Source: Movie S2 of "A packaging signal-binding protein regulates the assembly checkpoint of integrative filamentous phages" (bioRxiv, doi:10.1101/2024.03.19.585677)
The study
The authors examine PSB15, a protein encoded by the Xanthomonas filamentous phage ϕLf-UK, and ask how the phage packaging signal DNA and host thioredoxin (TrxA) relate to its behaviour in infected bacteria.

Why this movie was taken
It belongs to a live-imaging set comparing normal PSB15 with altered conditions. Living Xanthomonas campestris (Xcc-TcR, carrying plasmid pGII) were infected with phage encoding GFP-PSB15 (multiplicity of infection 1, 30 min), mounted in agarose and filmed by TIRF microscopy, which sees only about 100 nm near the glass. From the order in the text, this is probably the PSB15 A63D linker mutant; the paired condition, host TrxA G93D, cannot be excluded. One greyscale panel; bright signal is presumably GFP-PSB15. The inner membrane was stained with FM4-64, but no separate colour is evident in the frames supplied. Capture was 1 frame per second; the printed clock runs from 00:01 to 01:34 (min:s). No scale bar is visible.

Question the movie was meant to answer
Where is GFP-PSB15 signal seen, and how does its brightness change over time under this condition?

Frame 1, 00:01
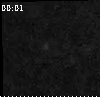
The system is a Xanthomonas cell newly infected by a filamentous phage, which must export progeny through the envelope without killing its host. In related phages such as M13, single-stranded genomes are coated by a binding protein in the cytoplasm, leaving a packaging-signal hairpin exposed. That hairpin leads the genome to an inner-membrane assembly complex, where coat protein replaces the binding protein as the virion extrudes; host thioredoxin is needed there, though its redox activity is not. PSB15 is being examined as a possible link between packaging signal, membrane and TrxA. If it delivers DNA, it should reach the membrane and later let go, so how long GFP-PSB15 stays matters as much as where it lands. The altered condition, probably the A63D linker mutant, may disturb one of these steps.

At this moment very little GFP-PSB15 is detectable near the glass-facing envelope. One weak, compact patch rises just above a grainy background, perhaps a few molecules beginning to gather at the membrane, but noise or autofluorescence could look similar. No cell outline is resolved, so I cannot assign the patch to a pole or side. The darkness elsewhere does not rule out PSB15 deeper in the cytoplasm, beyond the roughly 100 nm TIRF reaches.

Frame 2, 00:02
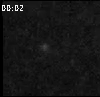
GFP-PSB15 is probably being held at one site near the glass-facing envelope. The weak patch is still in the same place a second later and its total signal has nearly doubled. This persistence makes random noise, which I had left open, a less likely explanation, though fixed autofluorescence remains possible.

In other bacteria, free GFP-sized proteins cross a cell in well under a second (3–14 µm²/s in E. coli, PMC3182251) and would blur into a haze. A spot that stays put therefore suggests PSB15 bound to something slow, such as the inner membrane or a phage DNA complex docked there. The gain is too quick for new synthesis and GFP maturation at this one spot. More likely, existing molecules are joining the site, or the complex is settling deeper into the evanescent field; brightness alone cannot separate these. The step exceeds the background noise, but one step does not yet show sustained recruitment. Nothing elsewhere clearly rises above background.

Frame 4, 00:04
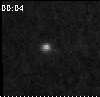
GFP-PSB15 is now clearly building up at a single site near the glass-facing envelope. The spot brightens at each second from 00:02 to 00:04, well beyond the flicker I was cautious about, and stays compact and almost in place. Steady autofluorescence would hold level or bleach, so it now fits poorly.

Free molecules should cross the cell faster than this, so the seconds-long rise is probably set by something slower than simple diffusion. One possibility is repeated capture of PSB15 by a membrane site or docked packaging-signal DNA; another is a preassembled PSB15–DNA complex sinking toward the membrane through the evanescent field, where small axial moves change brightness strongly. With no surrounding haze being visibly drained, I cannot choose between them.

If this is the altered condition, it has not abolished arrival near the envelope. Whether PSB15 can let go is still untested, as no loss has yet appeared.

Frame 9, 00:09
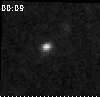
GFP-PSB15 is being retained at the first site and still shows a net gain, but the build-up has slowed. After the early rise, the focus changes little from 00:04 to 00:08, then brightens at 00:09 without moving appreciably. Bleaching alone would dim it, so arrival, or movement closer to the glass, at least offsets any bleaching and release. The plateau could mean that nearby binding sites or free PSB15 are running short, and the late gain another small delivery, but one brighter frame could also be a slight axial shift.

A second, much fainter patch is detectable at 00:08 and 00:09, clearly separate from the first. It resembles the first focus at its start, so PSB15 may be gathering at another envelope site. With no outline, I cannot tell whether both lie in one cell, and two weak frames leave this tentative.

The first focus has now lasted about eight seconds with no sign of release, too short a time to call release defective.

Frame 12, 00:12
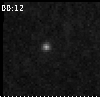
GFP-PSB15 at its first site dims abruptly: the focus stays near its peak through 00:10, is slightly weaker at 00:11, then loses about 40% of its signal within a second at 00:12. It shrinks in place, with no spot moving off along the envelope and no halo spreading around it. Molecules released into the cytoplasm would disperse too fast and too deep to be seen here, so partial unbinding is possible. Bleaching of many GFPs should be more gradual, though a few molecules could bleach in a visible step. A complex backing off from the glass would also dim.

The fainter second patch persists at 00:10 and sinks almost to background at 00:11–00:12, so any PSB15 held there is sparse. Its fading just before the main drop could also mean a small tilt or focus change dimmed both.

More than half the earlier signal remains at the first site, and one low frame cannot distinguish departure from a flicker.

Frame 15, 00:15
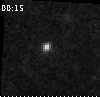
GFP-PSB15 signal has come back at its first site, so the dip at 00:12 was not lasting release. The focus brightens again at 00:13 and 00:14 and is strongest of this interval at 00:15, at a little over 90% of its 00:11 level, still compact and in the same place. Permanent bleaching alone cannot produce this recovery, and a true departure would have required rapid refilling of the same spot.

Refilling is possible if a membrane site or docked packaging-signal DNA stays put while PSB15 molecules come and go. Equally, one stable complex may have moved briefly away from the glass and back; the slight rotation of the registered image between frames suggests the cell or mount is shifting, which makes this plausible.

The fainter second patch returns with it: signal on the same side as at 00:08–00:10, a little farther from the focus, is visible from 00:13 and about as clear by 00:15 as before. Two weak patches dimming and returning around the time of the main dip favour some shared shift in depth, though the timing is not exact. It remains too diffuse to call a second binding site. The altered condition still permits retention for about 14 seconds, with sustained loss not yet seen.

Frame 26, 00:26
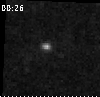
GFP-PSB15 remains held at the same envelope site, now for about 25 seconds. After a slight dip at 00:17 the focus rises and stays at a high, steady level from 00:18 to 00:22, about a quarter above the first plateau at 00:04–00:08. It then loses about a fifth in one second at 00:23, partly recovers at 00:25 and is weakest at 00:26, without leaving its place. The site may have gained some PSB15 and then lost it, or the complex may have sat closer to the glass for five seconds. The late dimming could be net unbinding, bleaching or a small retreat, and it is smaller than the 00:12 dip that reversed.

From about 00:21 the focus is elongated along one axis and slightly narrower across it. PSB15 may occupy two unresolved positions on the membrane, or its complex may be jiggling within a confined patch; at this pixel size, image registration could also produce such a change.

The diffuse patch seen at 00:15 persists to about 00:17–00:19 and is gone by 00:20, so no stable second site forms. The altered condition therefore permits lasting, localised retention, while full release remains unseen.

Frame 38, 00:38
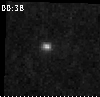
GFP-PSB15 is still held at the same envelope site after about 37 seconds, with no net loss over this interval. The dimming at 00:24–00:26 was not the start of release: the focus brightens by 00:30, weakens modestly through 00:34–00:36, then recovers by 00:38 without leaving its place. A one-way departure, or bleaching without replacement, should have left it progressively dimmer. PSB15 may be exchanging at a lasting membrane or docked-DNA site, or one stable complex may be shifting slightly in depth.

The focus's long axis tilts one way at 00:30 and 00:32 and the other at 00:34, which weakens my suggestion of two fixed neighbouring positions; confined jiggling or image registration fits better. A faint patch at 00:26 is gone by 00:28, so no second stable site appears.

Retention already outlasts that in the first movie of this set, probably normal PSB15, where a similar focus brightens within two seconds, stays bright for about seven and is nearly gone by 00:11. A slowed release step would fit, but that is one focus and its identity is inferred from movie order.

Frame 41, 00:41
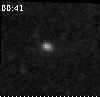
GFP-PSB15 is still retained at its envelope site at about 40 seconds, but it is less concentrated there. The peak falls by about a fifth from 00:38 to 00:41 while the focus lengthens, and the total signal barely changes, so this is mostly the same molecules spread over a larger patch, not loss. A PSB15 complex jiggling within one exposure, or a small lateral rearrangement on the membrane, could do this; so could image registration, which shifts noticeably at 00:41. It is not evidence of release.

A faint, diffuse patch also appears close beside the focus at 00:39–00:40 and has largely faded by 00:41. It could be PSB15 touching a neighbouring stretch of membrane, and the focus lengthens just as it fades, but nothing is seen crossing between them.

Another faint patch, well away from the focus, is visible at 00:40 and 00:41. It shifts with the image border rather than staying fixed relative to the focus, which hints that it lies on the glass or in another cell, not at a second PSB15 site in this one. Two weak frames cannot settle that.

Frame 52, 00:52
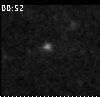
GFP-PSB15 stays at its envelope site through this interval but dips twice. The focus loses about a fifth of its signal from 00:41 to 00:42, then is fully bright again at 00:43–00:45, so that was not release. It dims modestly through 00:46–00:48 and recovers by 00:50. Between 00:50 and 00:52 it falls again by about 40%, becoming both dimmer and smaller. Because the signal does not spread as it falls, lateral rearrangement, which might have explained 00:41, fits poorly here.

Some PSB15 may have unbound within about two seconds, leaving a remnant still attached. A complex tilting or lifting slightly from the glass would look the same, and the similar drop at 00:12 reversed within seconds. Gradual bleaching of many GFPs is a poorer fit, given the strong signal at 00:50.

The faint distant patch of 00:41 is gone soon after, and others appear briefly elsewhere: weak ones near the edge of the field at 00:46–00:48, one much brighter spot cut by the edge for a single frame at 00:49, and a weak one at 00:52. These could be short-lived PSB15 contacts or signal in other cells; none forms a lasting second site. After about 51 seconds, partial loss is possible but complete release has not occurred.

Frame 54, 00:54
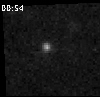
GFP-PSB15 remains at its envelope site after about 53 seconds, and the drop at 00:52 is reversing. The focus brightens at 00:53 and again at 00:54, in the same place, but by then it has regained only about half of what it lost after 00:50. The remnant I suggested at 00:52 may be refilling over seconds, by exchange at a lasting membrane or docked-DNA site. Repeated recoveries at one spot, with no visible nearby pool, make a stable complex moving slightly in depth at least as plausible. The registered image rotates again at 00:54, consistent with a shifting cell or mount.

The faint patch seen at 00:52 spreads at 00:53 and is weaker but still detectable at 00:54, in nearly the same position. PSB15 may be contacting another membrane region, but the patch is too diffuse to assign to this cell. The altered condition still shows retention without sustained loss.

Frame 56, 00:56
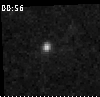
GFP-PSB15 remains concentrated at the same envelope site after about 55 seconds, and the recovery from the 00:52 dip continues. The focus lengthens along one diagonal at 00:55, then is compact again and brighter by 00:56. Because the stretch lasts only one frame and no separate spot splits off, it fits a complex jiggling within a confined patch, or image registration (the frame border also tilts), better than PSB15 spreading along the membrane.

The brighter, tighter focus at 00:56 could be the same molecules regathered, a few more recruited, or the complex sitting closer to the glass. Cumulative bleaching has evidently not yet outweighed these.

A very faint haze well off to one side persists through 00:56. It could be sparse PSB15 on another stretch of membrane or in a neighbouring cell, but it never condenses into a second focus. Under the altered condition the site still holds PSB15, with no sustained release.

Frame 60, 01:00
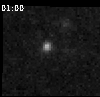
GFP-PSB15 is still retained at its envelope site after about 59 seconds, with no convincing loss. The focus weakens mildly through 00:58 and recovers by 00:59–01:00 without leaving its place. Its lower peak at 01:00 comes with a broader outline and an unchanged total, so the same molecules are spread over a slightly larger patch; jiggling or image registration fits, and unbinding or bleaching is not needed.

Away from this site, the sparse haze that has lingered on one side since 00:52 gathers into a broad patch at 00:59, its clearest so far, and is nearly as strong at 01:00. It moves a little sideways as it does so, and it forms no compact focus. The change does not simply follow the tilt of the image border, which weakens the idea of material fixed to the glass. PSB15 may be loosely contacting another membrane region, or lie deeper or in a neighbouring cell. The main focus shows no matching drop when the patch brightens, so nothing indicates transfer between them.

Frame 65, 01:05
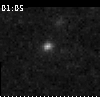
GFP-PSB15 is still held at the same envelope site after about 64 seconds. The focus is steady from 01:00 to 01:02, dims by about a fifth at 01:03–01:04 and recovers by 01:05, another shallow dip that reversed. Its elongation at 01:05 is small and fits jiggling or image registration as well as any rearrangement of PSB15. Bleaching without replacement still has no visible net effect.

The broad, weak patch away from the focus holds its brightness through 01:05, and signal on that side has now lingered for over ten seconds, so "brief contact" understates it. It shifts sideways from 01:02 to 01:05, by more than the shift of the image border, comes somewhat nearer the focus, and never tightens. PSB15 there may be loosely tethered and mobile, perhaps on an internal complex at the edge of TIRF range, or in another moving cell. It does not reach or visibly feed the focus, so PSB15 delivery between them is not shown.

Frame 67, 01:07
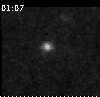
GFP-PSB15 remains at the same envelope site after about 66 seconds. The focus brightens at 01:06 and holds that total at 01:07, where only its peak is lower because it is slightly broader. The site is back to nearly its highest level, so the dip at 01:03–01:04 has fully reversed. The slight elongation comes and goes from frame to frame, which favours jiggling or image registration over a lasting rearrangement. No step in this interval looks like release.

The faint second patch now moves away from the focus: it spreads and dims at 01:06, then is seen weakly farther out at 01:07. Rotation of the image about the focus would swing it round without increasing that distance, so real movement is likelier, though its centre is hard to place. PSB15 there may ride on a loosely held complex or in another shifting cell. Moving away while the focus stays strong argues against this patch supplying PSB15 to the site, though an unseen cytoplasmic pool still could.

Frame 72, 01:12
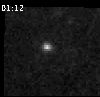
GFP-PSB15 remains concentrated in the same focus after about 71 seconds, with no sustained loss. The focus dims slightly at 01:08, is bright again by 01:09–01:10 at close to its highest level, and eases a little by 01:11–01:12 while staying compact. This again fits a lasting complex that jiggles or changes depth, or exchange balanced by refilling. One caution: the image border shifts sideways by 01:12 while the focus stays centred. If registration followed the focus or its cell, a fixed position does not independently show that PSB15 is immobile on the membrane.

The distant patch stops receding after about 01:10 and drifts sideways, opposite to the border shift, so glass-bound debris remains unlikely. Another faint patch beside the focus at 01:10–01:11 is almost gone by 01:12; it could be a brief PSB15 contact or noise. Neither event comes with a lasting fall in the focus, so PSB15 transfer is not shown.

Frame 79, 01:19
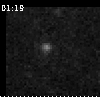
GFP-PSB15 may be starting a net loss from its long-held site after about 78 seconds. From 01:12 the focus weakens almost steadily and by 01:19 has lost about a third of its signal. Earlier dips were usually abrupt and reversed within seconds, whereas this decline runs over about seven seconds without a clear recovery. The focus stays in place and broadens only at 01:18–01:19, with a faint one-sided tail, so some of the fall in peak is spreading, but the total has dropped too.

PSB15 may be unbinding a few molecules at a time faster than it is replaced. Cumulative bleaching, which earlier showed no net effect, now fits equally well, as does a slow retreat from the glass. Much PSB15 signal remains, so release is at most partial.

The distant patch persists without approaching and does not brighten as the focus fades, while another very faint one, visible from 01:17 to 01:19, is too weak to identify as a destination for lost PSB15.

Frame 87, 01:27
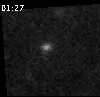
GFP-PSB15 stays at its long-held site after about 86 seconds, and the net loss I suspected at 01:19 has partly reversed. The focus climbs from 01:19 to 01:24, regaining more than half of what it had lost since 01:12, then slips again to 01:27, where it is still brighter than at 01:19. Permanent bleaching or one-way unbinding alone cannot explain the rise, but the site has not returned to its level of 01:09–01:12, so some lasting loss beneath the fluctuation is possible. A slow change in depth, or exchange with temporary under-filling, could produce the rise and fall. At 01:26–01:27 the focus is elongated along one axis, but no spot splits off; jiggling or registration remains likelier than spreading, especially as the image rotates.

The distant patch brightens too, to about twice its 01:19 level at 01:24–01:25, then fades by 01:27. Two separate signals rising and falling together hint that a small tilt or focus shift moved both nearer the glass, although the two have not kept step earlier. The very faint patch on roughly the opposite side recurs, near background. Neither visibly exchanges PSB15 with the focus, and full release is still unseen.

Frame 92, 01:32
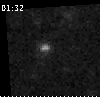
GFP-PSB15 is still concentrated at its long-held envelope site after about 91 seconds. The focus is fairly steady from 01:27 to 01:32, but at a level roughly a quarter to a third below its best at 00:18–00:22, so part of the loss that began after 01:12 has lasted. Slow unbinding, bleaching and a slight retreat from the glass all fit so small a loss. Small changes in the focus's width and tilt, without any spot splitting off, fit a confined complex jiggling, or image registration, better than PSB15 spreading along the membrane.

The distant patch weakens and spreads, then is clearer at 01:32, displaced sideways relative to the focus by far more than the border moved. With the signal near background between, it may be the same patch moving or a different one appearing. The faint one opposite is seen again at 01:28 and 01:30. Neither can be called a PSB15 site in this cell.

Retention nearly spans the recording. Against about seven bright seconds in the first movie of the set, probably normal PSB15, this looks prolonged, though each is a single focus.

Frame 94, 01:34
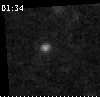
GFP-PSB15 is still held at its long-lived envelope site when the recording ends, about 93 seconds after the first weak signal. The focus brightens at 01:33, then eases at 01:34 with a broader outline. This fits the same confined jiggling, depth change or image registration seen before and is not release.

The distant patch shifts sideways and slightly outward, well beyond the small shift of the image border, whose tilt barely changes. Registration alone therefore explains it poorly; weak PSB15 on a mobile complex or in another moving cell remains possible, as does one faint patch fading while another appears. It does not feed the focus.

Across the movie, PSB15 reached the site within seconds. The abrupt dips reversed, while the decline after 01:12 reversed only in part, leaving the focus about a quarter below its best. Ninety-three seconds is thus a minimum dwell. In the first movie of the set, probably normal PSB15, the focus brightens as fast but vanishes in place after about seven bright seconds. Arrival therefore seems intact here and release slow or impaired. More cells are needed, and TIRF cannot separate a stable complex from balanced exchange.

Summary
Filamentous phages export their genomes through the envelope of a living host. In relatives such as M13, a packaging-signal hairpin leads the coated genome to an inner-membrane assembly complex that needs host thioredoxin (PMC9228878, PMC5408679). PSB15 may link signal, membrane and TrxA; if so, it should reach the membrane, hold and then let go.

Here, GFP-PSB15 began as one barely detectable patch (00:01), brightened clearly by 00:04, and reached its steadiest high level at 00:18–00:22. It then stayed in one compact focus until 01:34. Abrupt losses of about 40% at 00:12 and 00:50–00:52 reversed within seconds. A slower decline of about a third from 01:12 to 01:19 reversed only partly, and the last eight seconds averaged about a quarter below the 00:18–00:22 level. Modest net loss through unbinding, bleaching or retreat from the glass is therefore likely, but not full release. Balanced exchange at a membrane or docked-DNA site could explain the persistence, as could a stable complex shifting in depth. Fainter, diffuse patches came and went elsewhere without visibly feeding the focus.

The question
GFP-PSB15 was seen mainly in one focus within TIRF range, near the glass-facing envelope. It rose from near background at 00:01 to bright by 00:04, fluctuated without disappearing (00:54, 01:07) and was still present, somewhat weaker, at 01:34: at least 93 seconds of retention. In the first movie of the set, probably normal PSB15, a focus brightens equally fast, stays bright for about seven seconds and is nearly gone by 00:11, although a second focus appears later. Movies S4–S6 also show foci that go dark or nearly so within 30 seconds, after roughly 9–24 seconds; the third movie, like this one, retains its focus for the whole 100 seconds while dimming. The altered condition thus seems to leave arrival intact and to slow or block release. The limits are one focus per movie, conditions inferred from movie order, and no outline or membrane stain, so membrane binding and position in the cell are inferred.

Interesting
1. PSB15 brightened within about three seconds, levelled off, then stepped up again (00:01–00:09). Its site may have limited capacity, or a preformed complex may have settled near the glass. The equally fast rise in the first movie suggests that this step does not depend on what was altered. I am confident of the rise, not its cause. Counting GFP by bleaching steps, with packaging-signal DNA labelled, would help separate these.

2. The focus dimmed and recovered within seconds (00:12–00:15, 00:41–00:43, 00:52–00:56). PSB15 may exchange rapidly, or one complex may move in depth. From 00:59 to 01:29 the focus and the distant patch did not brighten and dim together overall, which argues against a whole-field focus shift as the main cause, but not against local tilting. Bleaching the focus and watching for recovery would test exchange; an inner-membrane protein imaged simultaneously would report depth changes.

3. Diffuse signal recurred on one side of the focus (00:08–00:19, from 00:52, clearest at 00:59–01:05 and 01:24–01:25) and moved relative to it, about four to six focus-widths away. If the focus is diffraction-limited, that is perhaps 1–1.5 µm, so it could lie in the same cell on a loosely tethered complex, or in a neighbour. Confidence is low because it is near background and registration moves the image. Cell outlines, unregistered data and uninfected or GFP-free controls would test this.

